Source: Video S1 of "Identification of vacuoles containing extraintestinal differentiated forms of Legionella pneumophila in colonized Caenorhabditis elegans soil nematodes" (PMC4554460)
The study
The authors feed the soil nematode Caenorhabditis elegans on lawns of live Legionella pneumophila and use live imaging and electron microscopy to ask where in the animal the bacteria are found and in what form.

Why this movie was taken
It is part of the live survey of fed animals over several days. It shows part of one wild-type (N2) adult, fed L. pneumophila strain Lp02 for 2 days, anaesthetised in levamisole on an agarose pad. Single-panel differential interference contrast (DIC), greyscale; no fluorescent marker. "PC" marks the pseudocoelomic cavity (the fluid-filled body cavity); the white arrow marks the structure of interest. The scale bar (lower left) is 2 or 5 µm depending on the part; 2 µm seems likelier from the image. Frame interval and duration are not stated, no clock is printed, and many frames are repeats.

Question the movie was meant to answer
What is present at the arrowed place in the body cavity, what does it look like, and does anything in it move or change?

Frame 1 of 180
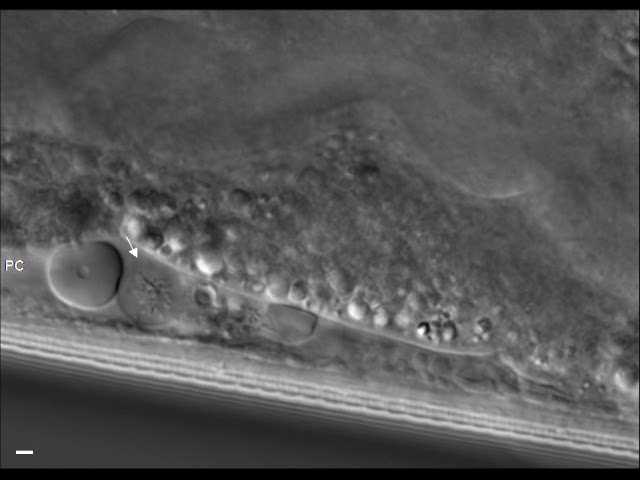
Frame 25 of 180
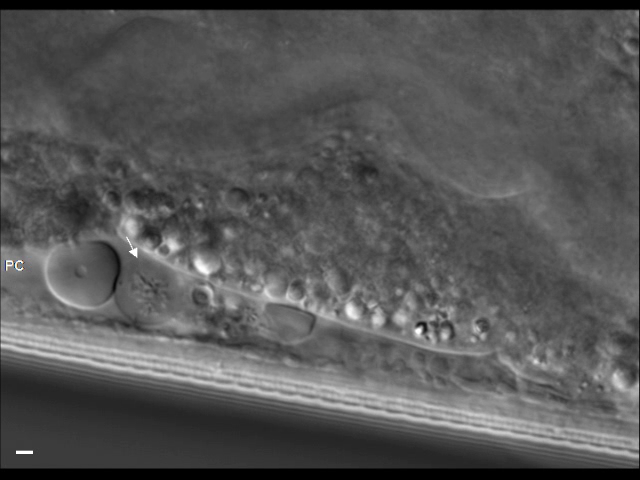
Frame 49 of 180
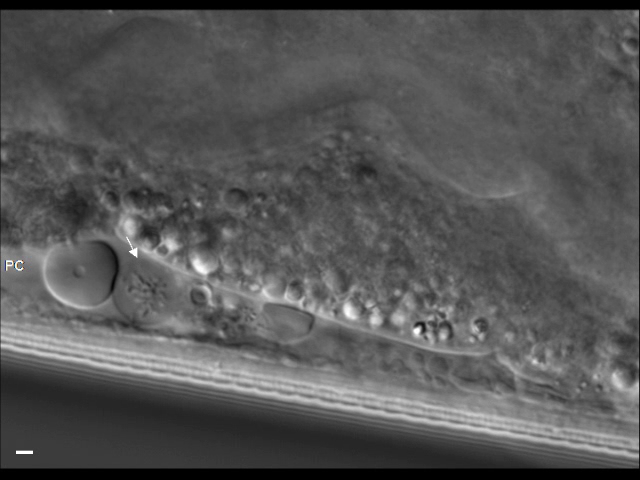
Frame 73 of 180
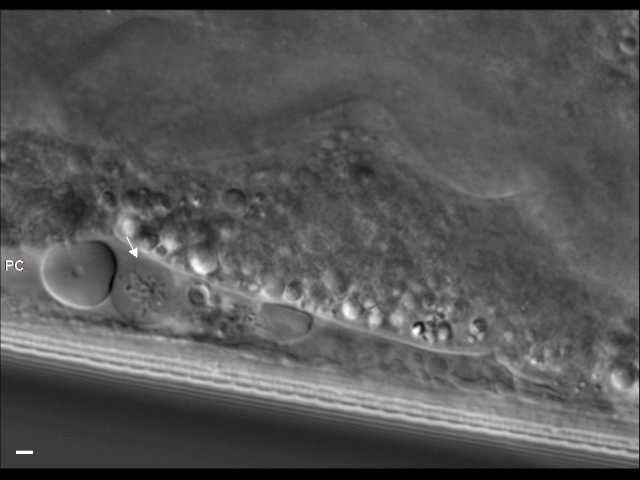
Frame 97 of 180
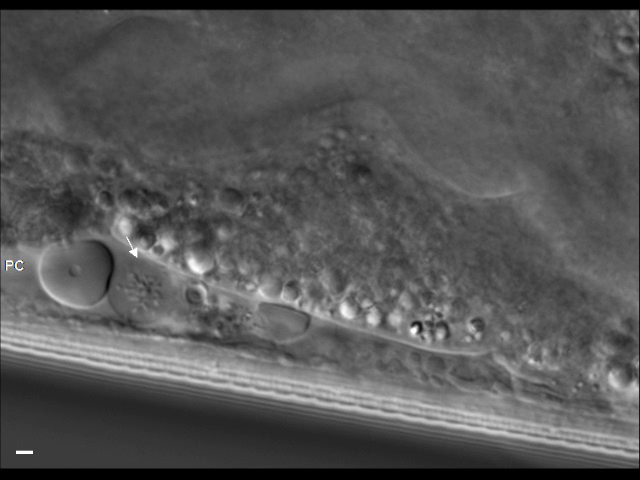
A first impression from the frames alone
A vacuole-like compartment holding about a dozen bacterium-sized rods lies outside the gut. Frames show a rounded, faint-edged body about 8 µm across enclosing rods and specks of about 1-2 µm, on the cavity side of a continuous line that is probably the intestinal basal surface. Swallowed bacteria normally stay in the gut lumen, so rods in a bounded body in the cavity would imply passage across the gut or transport inside a host compartment. Inference: this resembles a Legionella-containing vacuole. DIC alone cannot establish species, viability or a host membrane.

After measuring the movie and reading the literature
Bacterium-like rods in a body-cavity vacuole, already reported
In one worm fed Legionella for two days, a faint bubble about 9 micrometres wide outside the gut holds a cluster of bacterium-sized rods; the source paper already describes and pictures this same bubble, and the movie alone cannot prove that the rods are Legionella.

Swallowed bacteria normally stay inside the worm's gut. In this movie one rounded body, about 9 µm across, lies on the body-wall side of the gut's basal line and holds a cluster of rod-like objects, mostly 0.4-1.8 µm long. This is one body in one worm. Its edge is clear only at the left and below, so complete enclosure is inferred. Matching to Video S1A shows that the movie is part B and its bar 2 µm. Its 180 frames hold 30 time points.

'About a dozen' rods is an estimate. A threshold count gives 12-14 dark elements, but equal circles of gut texture give 9-13. What sets the body apart is the stronger contrast of its centre, the rod shapes seen by eye, and the difference from the smooth sphere next to it, which gives 1-3.

S1A shows the same body again. S1C shows two more arrowed bodies beside the gonad. In the only control movie opened, one E. coli-fed young worm, three of three smooth spheres lack rods; one field cannot establish absence.

Motion is weak here. A lower-left group changes more than equally faint gut patches, perhaps through focus, while the whole cluster barely exceeds them, and in S1A it is almost still. In S1C the contents of both bodies rearrange between time points while nearby specks do not. Thermal jostling would suffice, so this only loosens the paper's word 'nonmotile'.

The paper reports the finding directly: the text describes rod-filled vacuoles in the cavity at day 2, Figure 2A-B is this body, and the Video S1 legend names it. The suggested controls are stated too, mostly as data not shown. Nothing in the first reader's finding is new.

The identification remains partly open. The authors write 'presumably Lp02', immunogold failed in tissue, and the labelled figure shows the gut lumen only. Electron micrographs are from day 6, in gut and gonad cells, with small tight vacuoles; fluorescence is from later days too. Cavity vacuoles fell only marginally with secretion mutants. I put lawn bacteria at about 65%. The container's origin is untested: release from gut cells is the authors' model, and a coelomocyte is an unmentioned alternative suggested only by the neighbouring vesicles. A coelomocyte membrane marker with labelled bacteria at day 2 would decide.

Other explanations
The shares below overlap, since the first concerns the container and the others the contents.
1. A swollen vacuole of a coelomocyte, the worm's scavenger cell, that has taken up bacteria (about 15%). For: packed in a row with a smooth sphere, a ring, a granular patch and a half-moon vesicle. Against: no cell outline or marker; no paper opened shows bacteria in coelomocytes.
2. Host debris or crystals in a cavity droplet (about 20%). For: rod-free droplets of similar look occur in S1, S2 and the OP50 worm; texture count not distinctive against gut tissue. Against: 0 of 3 spheres in the control contain rods; bacterial size of the elements.
3. Gut-cell vacuole seen in projection (about 8%). Against: body and gut line are sharp together.
4. Sperm (about 2%). Against: round cells in the spermatheca in S6.
5. Compression or repeated frames (under 1%). Against: same body in S1A.

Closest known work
PMC4554460 (opened): the source paper, same body and same reading. Nothing of the first reader's finding is left as new. Left over: S1C contents move although the text says nonmotile, and the untested coelomocyte alternative.
PMC4610217 (opened, passages): Mycobacterium avium in C. elegans, in the lumen and touching the epithelium; no cavity vacuole.
PMC4985157 (opened, passages): coelomocytes make lysozyme with little role in defence.
PMC8396242 (opened, passages): review; coelomocytes as fluid-uptake cells.
PMC2605933 (abstract only): microsporidia in gut cells.

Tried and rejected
S1C registered on the gonad failed because the gonad slides about 32 px past the vacuole; local tracking held. First S1A bar reading failed and was redone. Motion of the whole cluster in this movie was rejected: faint gut patches change nearly as much. Counting rods by threshold was rejected as proof: gut texture gives similar numbers. Searches found no closer paper.

